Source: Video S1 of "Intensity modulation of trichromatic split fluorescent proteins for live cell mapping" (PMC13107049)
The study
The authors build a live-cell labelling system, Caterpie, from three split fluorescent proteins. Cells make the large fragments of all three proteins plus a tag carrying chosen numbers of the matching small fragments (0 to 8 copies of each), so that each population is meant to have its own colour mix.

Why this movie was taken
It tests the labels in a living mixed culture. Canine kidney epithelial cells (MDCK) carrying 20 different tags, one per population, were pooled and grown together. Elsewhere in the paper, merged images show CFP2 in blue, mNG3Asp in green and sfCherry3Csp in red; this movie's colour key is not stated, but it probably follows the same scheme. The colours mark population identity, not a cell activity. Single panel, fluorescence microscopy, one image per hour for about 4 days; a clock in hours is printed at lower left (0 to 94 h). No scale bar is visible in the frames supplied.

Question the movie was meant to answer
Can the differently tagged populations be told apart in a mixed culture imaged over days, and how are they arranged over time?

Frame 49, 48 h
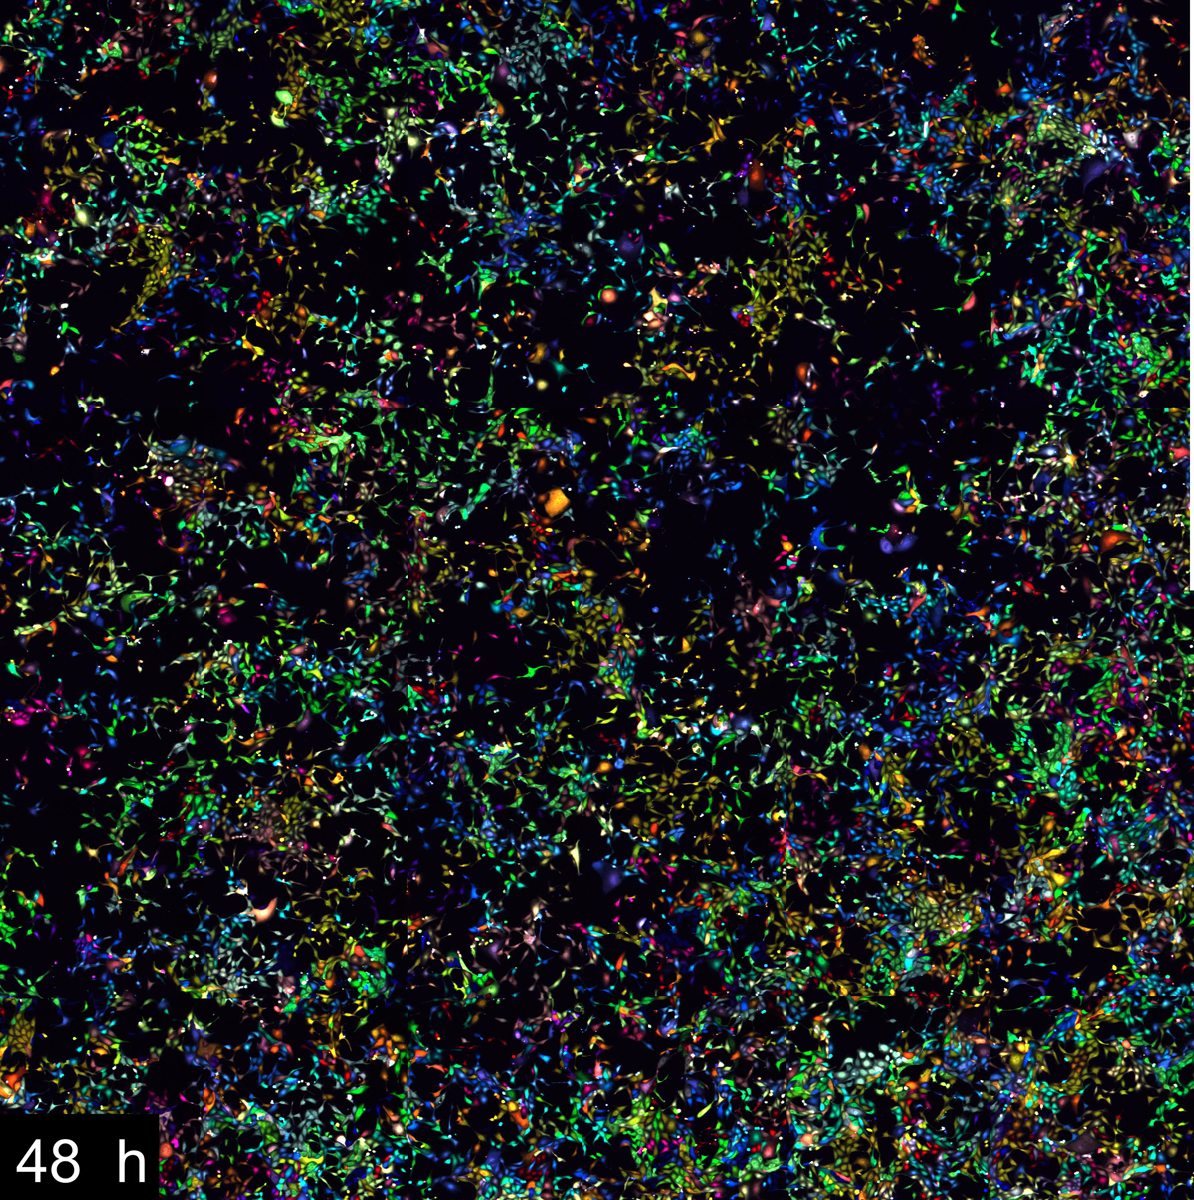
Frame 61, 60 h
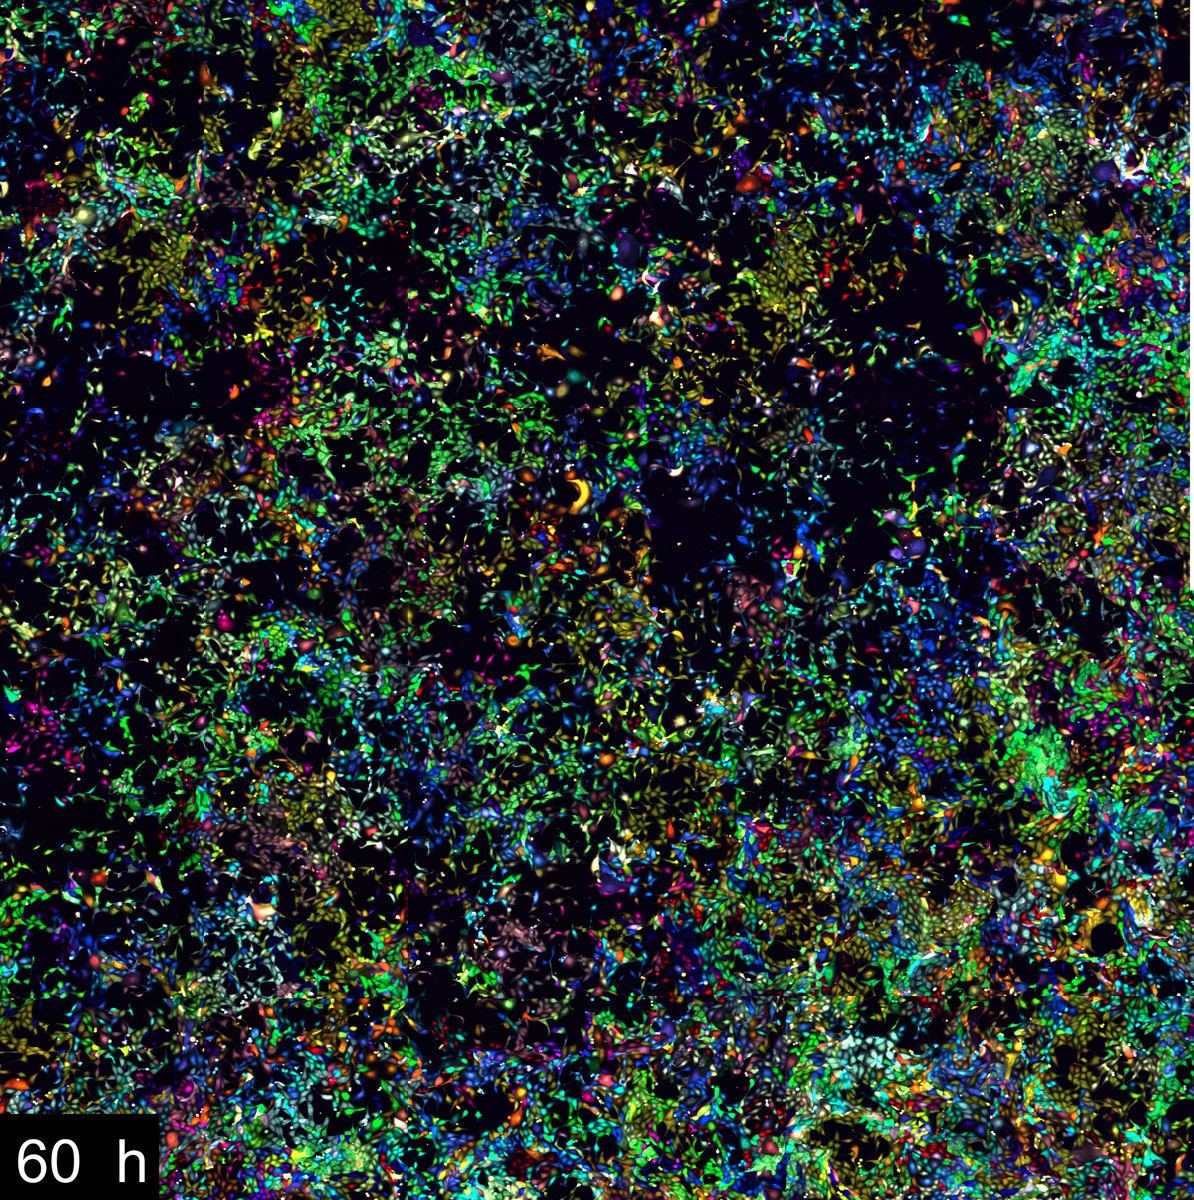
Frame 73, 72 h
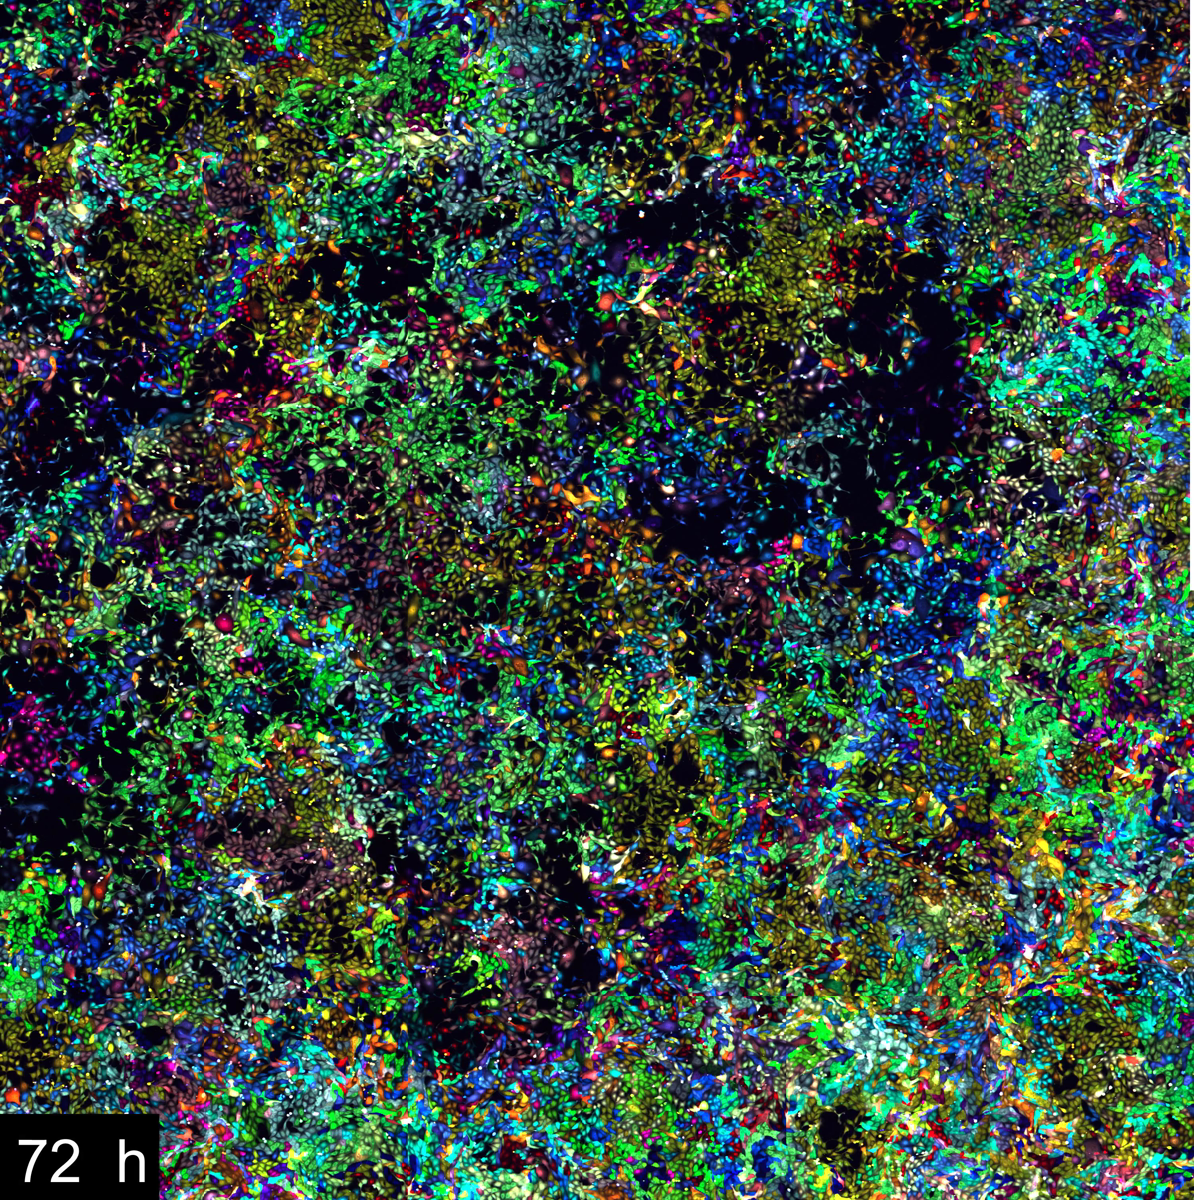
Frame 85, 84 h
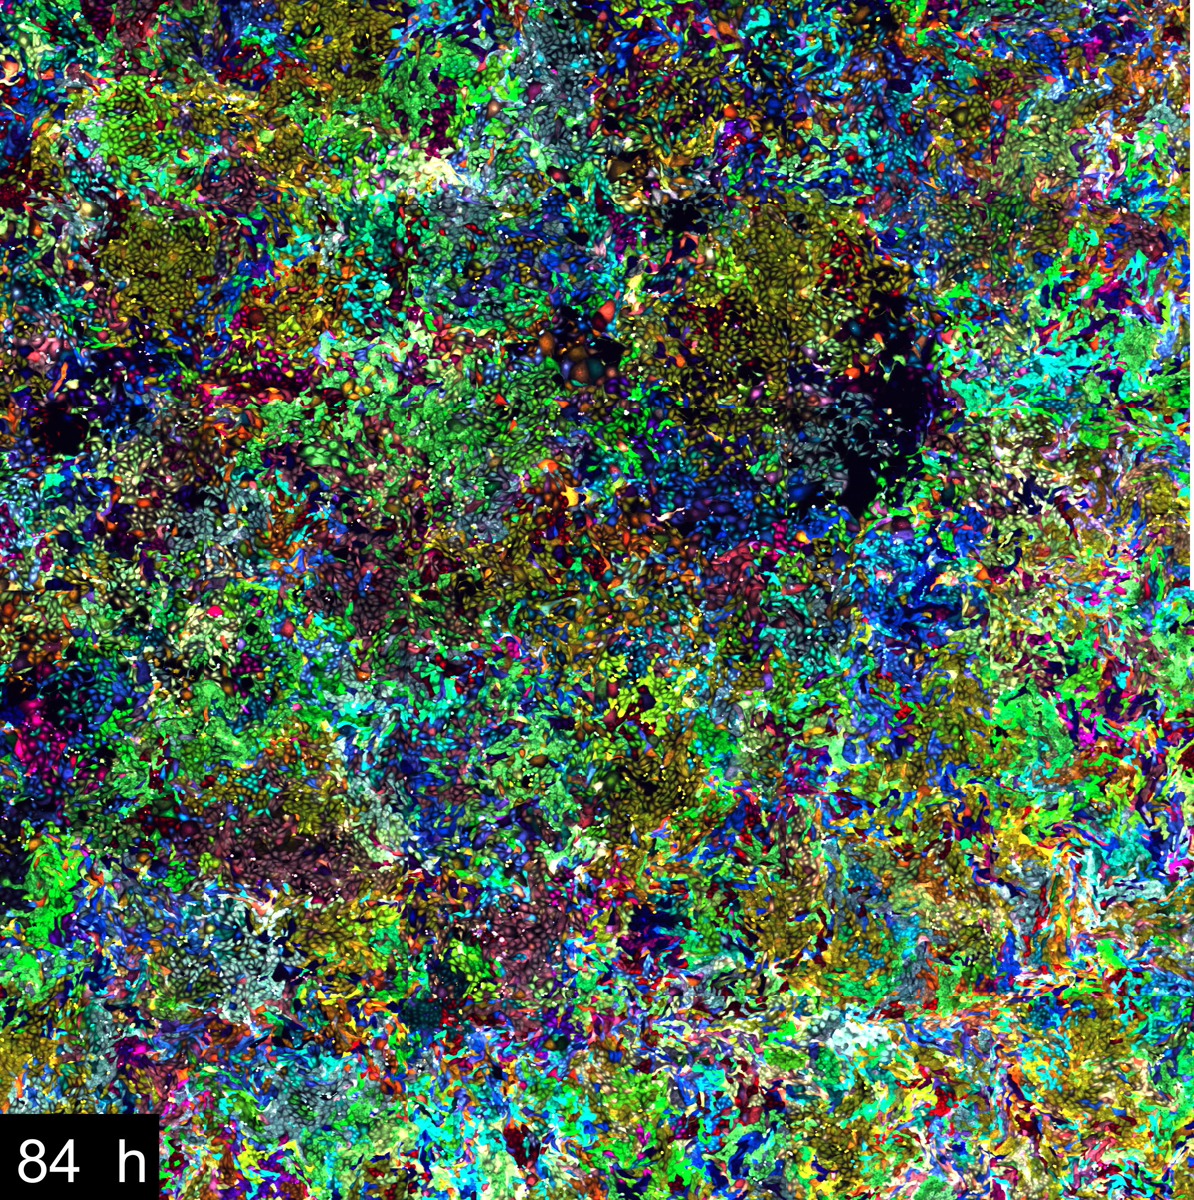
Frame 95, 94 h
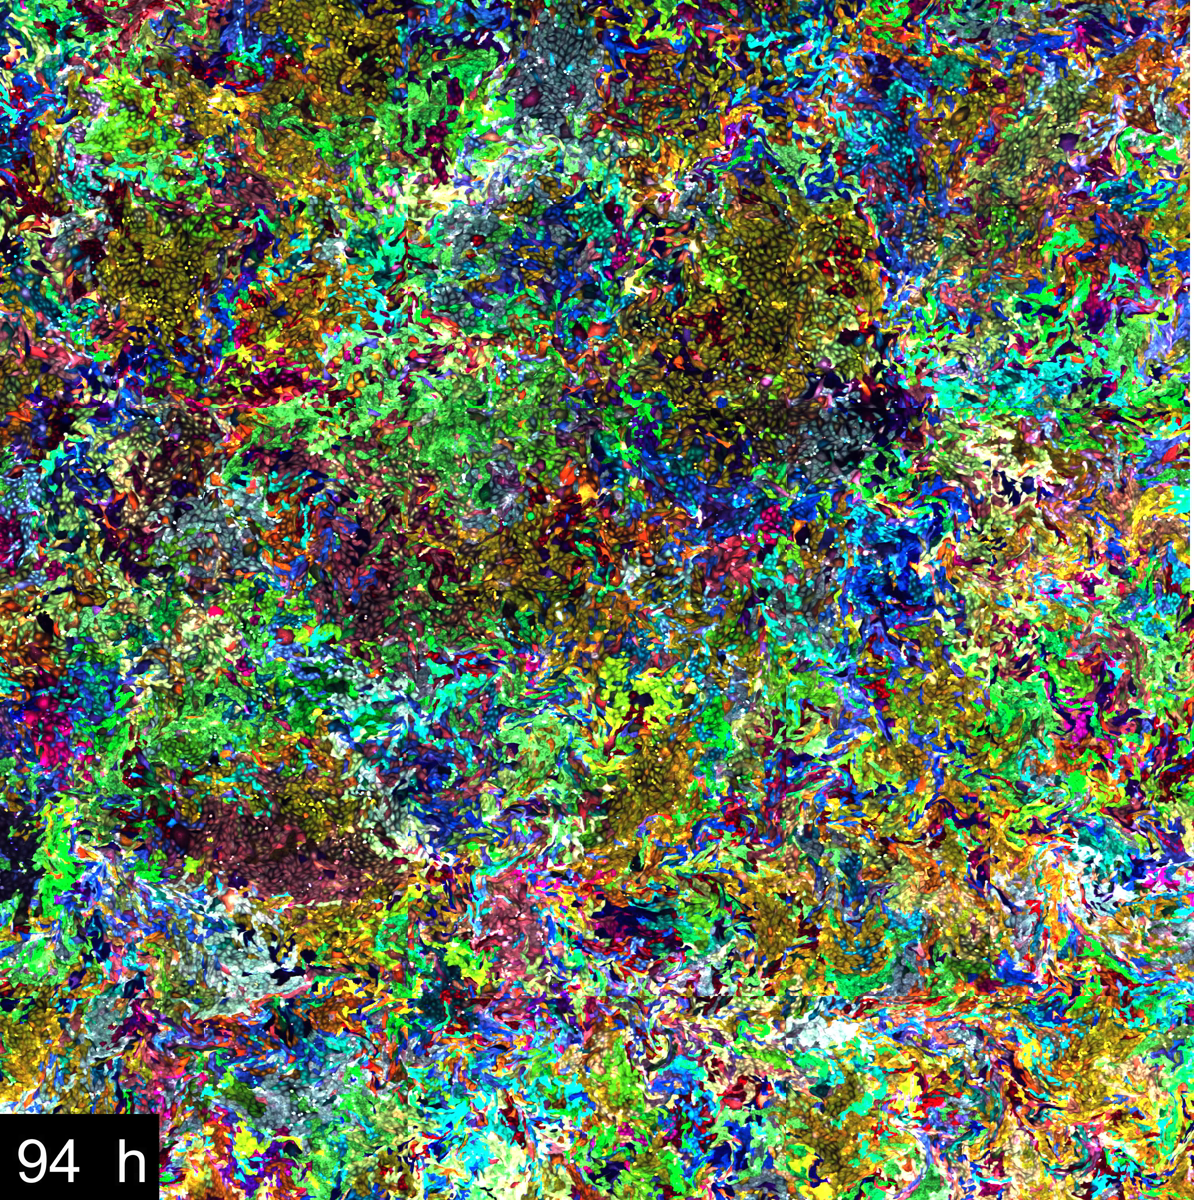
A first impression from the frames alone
The most crowded epithelium becomes streaky and mobile instead of jamming. Where cells have been densest since seeding, they stretch into long interlocking streaks and curved streams from about 66-72 h, and these are strongest at 84-94 h. Small-celled cobblestone patches persist beside them. MDCK layers are generally known to slow and become more regular as density rises, so late elongation and flow in the densest areas is not the expected order. Inference: the dense layer may be fluidised by a density or pressure difference toward the remaining gap, so solid-like and fluid-like tissue coexist. Alternatives are cells overlapping in layers, so that streaks are thin cells lying over others, or a mesenchymal-like subset with weak junctions. The spindle shapes earlier in the movie make weak junctions plausible.

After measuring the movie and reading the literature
Crowded cell sheet streams and streaks before slowing
In one movie of a kidney-cell layer that had just grown together, the most crowded regions moved for hours towards the last sparse area and formed streaks lying along the direction in which the tissue was being stretched, then began to slow; the least streaked regions moved almost as fast, and what causes the streaks was not tested.

Limits first. This is one field of one movie; the units are overlapping image windows, not cells. Cells could not be segmented, density was not counted, and a single image plane cannot exclude layering.

The first reader saw the most crowded MDCK regions turn into streaks, and proposed that dense tissue is fluidised by a density difference towards the gap while compact patches stay solid.

The streaks are real as a tissue texture. Timed from each region's own closure, local orientation order rises over about a day from 0.112 to 0.173, and is highest where the layer closed first, although that link is weak within confluent tissue (rho -0.21). Saturation and mosaic seams do not produce it. Elongation of individual cells rests on looking.

The motion is real, but "instead of jamming" is too strong. Early-closing tissue peaks at 2.50 px/h near 80 h and slows to 1.92 by 92 h; the 480 windows farthest from late-closing areas slow from 2.27 to 1.56.

The proposed direction is right. Mean motion is inward to the last gap in 5 of 5 sectors, strongly from the right, below and above, weakly from the left; this begins around 70 h. In the 1,087 most streaked windows, streaks lie along the axis in which the flow stretches the tissue (0.56; four shifted maps about zero). Three artificial flows imposed on the same images give only 0.01-0.08. They follow the 14-hour net travel less well (0.22), and the amount of stretch predicts the amount of streaking only weakly (rho 0.17). Whether flow stretches cells or elongated cells drive the stretching is untested.

The second half of the idea fails. The least streaked regions are not solid islands: they move about a tenth slower and persist in direction nearly as long (2,354 windows). Stacked cells remain possible; colours do not become more mixed, a weak argument against.

The source paper uses the movie only for population identification; the text searched, Methods, Fig. S5 and Fig. 7 report no speed, shape or flow. The nearest paper opened, PMC7591531, shows MDCK cells elongating along migration into free space, mainly at the edge; PMC5990758 shows density-dependent flow and slowing. What is left as new is order highest far from the closing area, in tissue already slowing. I rate it a new case of a known kind. A confocal stack with a membrane label, continued past 94 h, is the deciding test.

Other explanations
1. Solid-like cobblestone beside fluid streaks (first reader), about 10%. Against: nearly equal speed and persistence (2,354 windows); coherence-speed rho 0.11 and 0.02. For: a small speed difference does exist, CI 0.06 to 0.37. Patches were ranked by coherence, not outlined cell by cell. Some cobblestone, such as the central olive patch, closes late and still has gaps, so it is not a density-matched comparison.

2. Stacked or overlapping cells, or an optical plane cutting different heights: about 25% as a contribution, under 10% as sole cause. For: rising foreground brightness (median 101 to 148, frames 61-95), which thicker or layered tissue would give. Against: unclipped colours do not become more mixed (low-purity fraction 0.166 to 0.158), a weak test; streaks follow extension of the flow. The deciding test, a confocal stack, cannot be run.

3. Display saturation merging neighbours: under 5% as the cause of the rise, although coherence does correlate with saturation (rho 0.18) and borders in bright clones are lost.

4. Seams, stage drift, velocimetry aperture bias: under 5%.

5. Elongated, weak-junction or active-nematic cells that themselves generate the stretching: about 25% as a contribution. For: spindle cells before closure; an extensile nematic also extends along the cell axis. Nothing here separates cause from effect.

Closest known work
NEAREST, OPENED: PMC7591531 (passages). A confluent MDCK-II layer released into free space; edge cells speed up and elongate in the direction of migration, mobilisation spreads backwards, cells far from the edge stay slower and rounder. Same: MDCK, flow into space, elongation along movement. Left as new: streak order here is greater far from late-closing areas (0.177 beyond 220 px, 480 windows, against 0.142 within 40 px, 1,453 windows), in a self-closing layer with no barrier release, and keeps rising after closure. Their measure is cell aspect ratio, mine is texture order, so the contrast is indirect.

PMC5990758 (passages opened): long-range migration of a non-proliferating epithelial layer; velocity set by density; divisions lead to jamming. Same: millimetre-scale flow from dense to sparse, slowing with density. Differs: one-dimensional strips, no streak order.

PMC11459176 (abstract passage only): simulated shear-aligning flow produces nematic order near the solid-liquid transition. Same: flow-aligned shape. Differs: model.

Seen only as search abstracts: PMC13469578 (mentions local nematic order in MDCK on soft substrates), PMC7075903 (swirl-like correlated motion). PMC3268281 (MDCK contact inhibition) could not be opened; recalled content is a lead only.

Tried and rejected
Failed instruments: watershed over-split cells (median about 23 px in every frame) and showed almost no aspect-ratio change; window autocorrelation ratio changed only 1.40 to 1.50 and had no positive control. Both count as uninformative, and neither supports single-cell elongation.

Rejected as causes: seams, saturation, aperture bias, stage drift.

Came out weak or negative: streakiness against speed; streakiness against closure time (rho -0.21 and -0.11); streakiness against strain rate (rho 0.17); streaks against 14 h net flow direction (0.22). Pre-closure speeds mix isolated cells and static debris, so the rise around closure is less certain than the later fall.

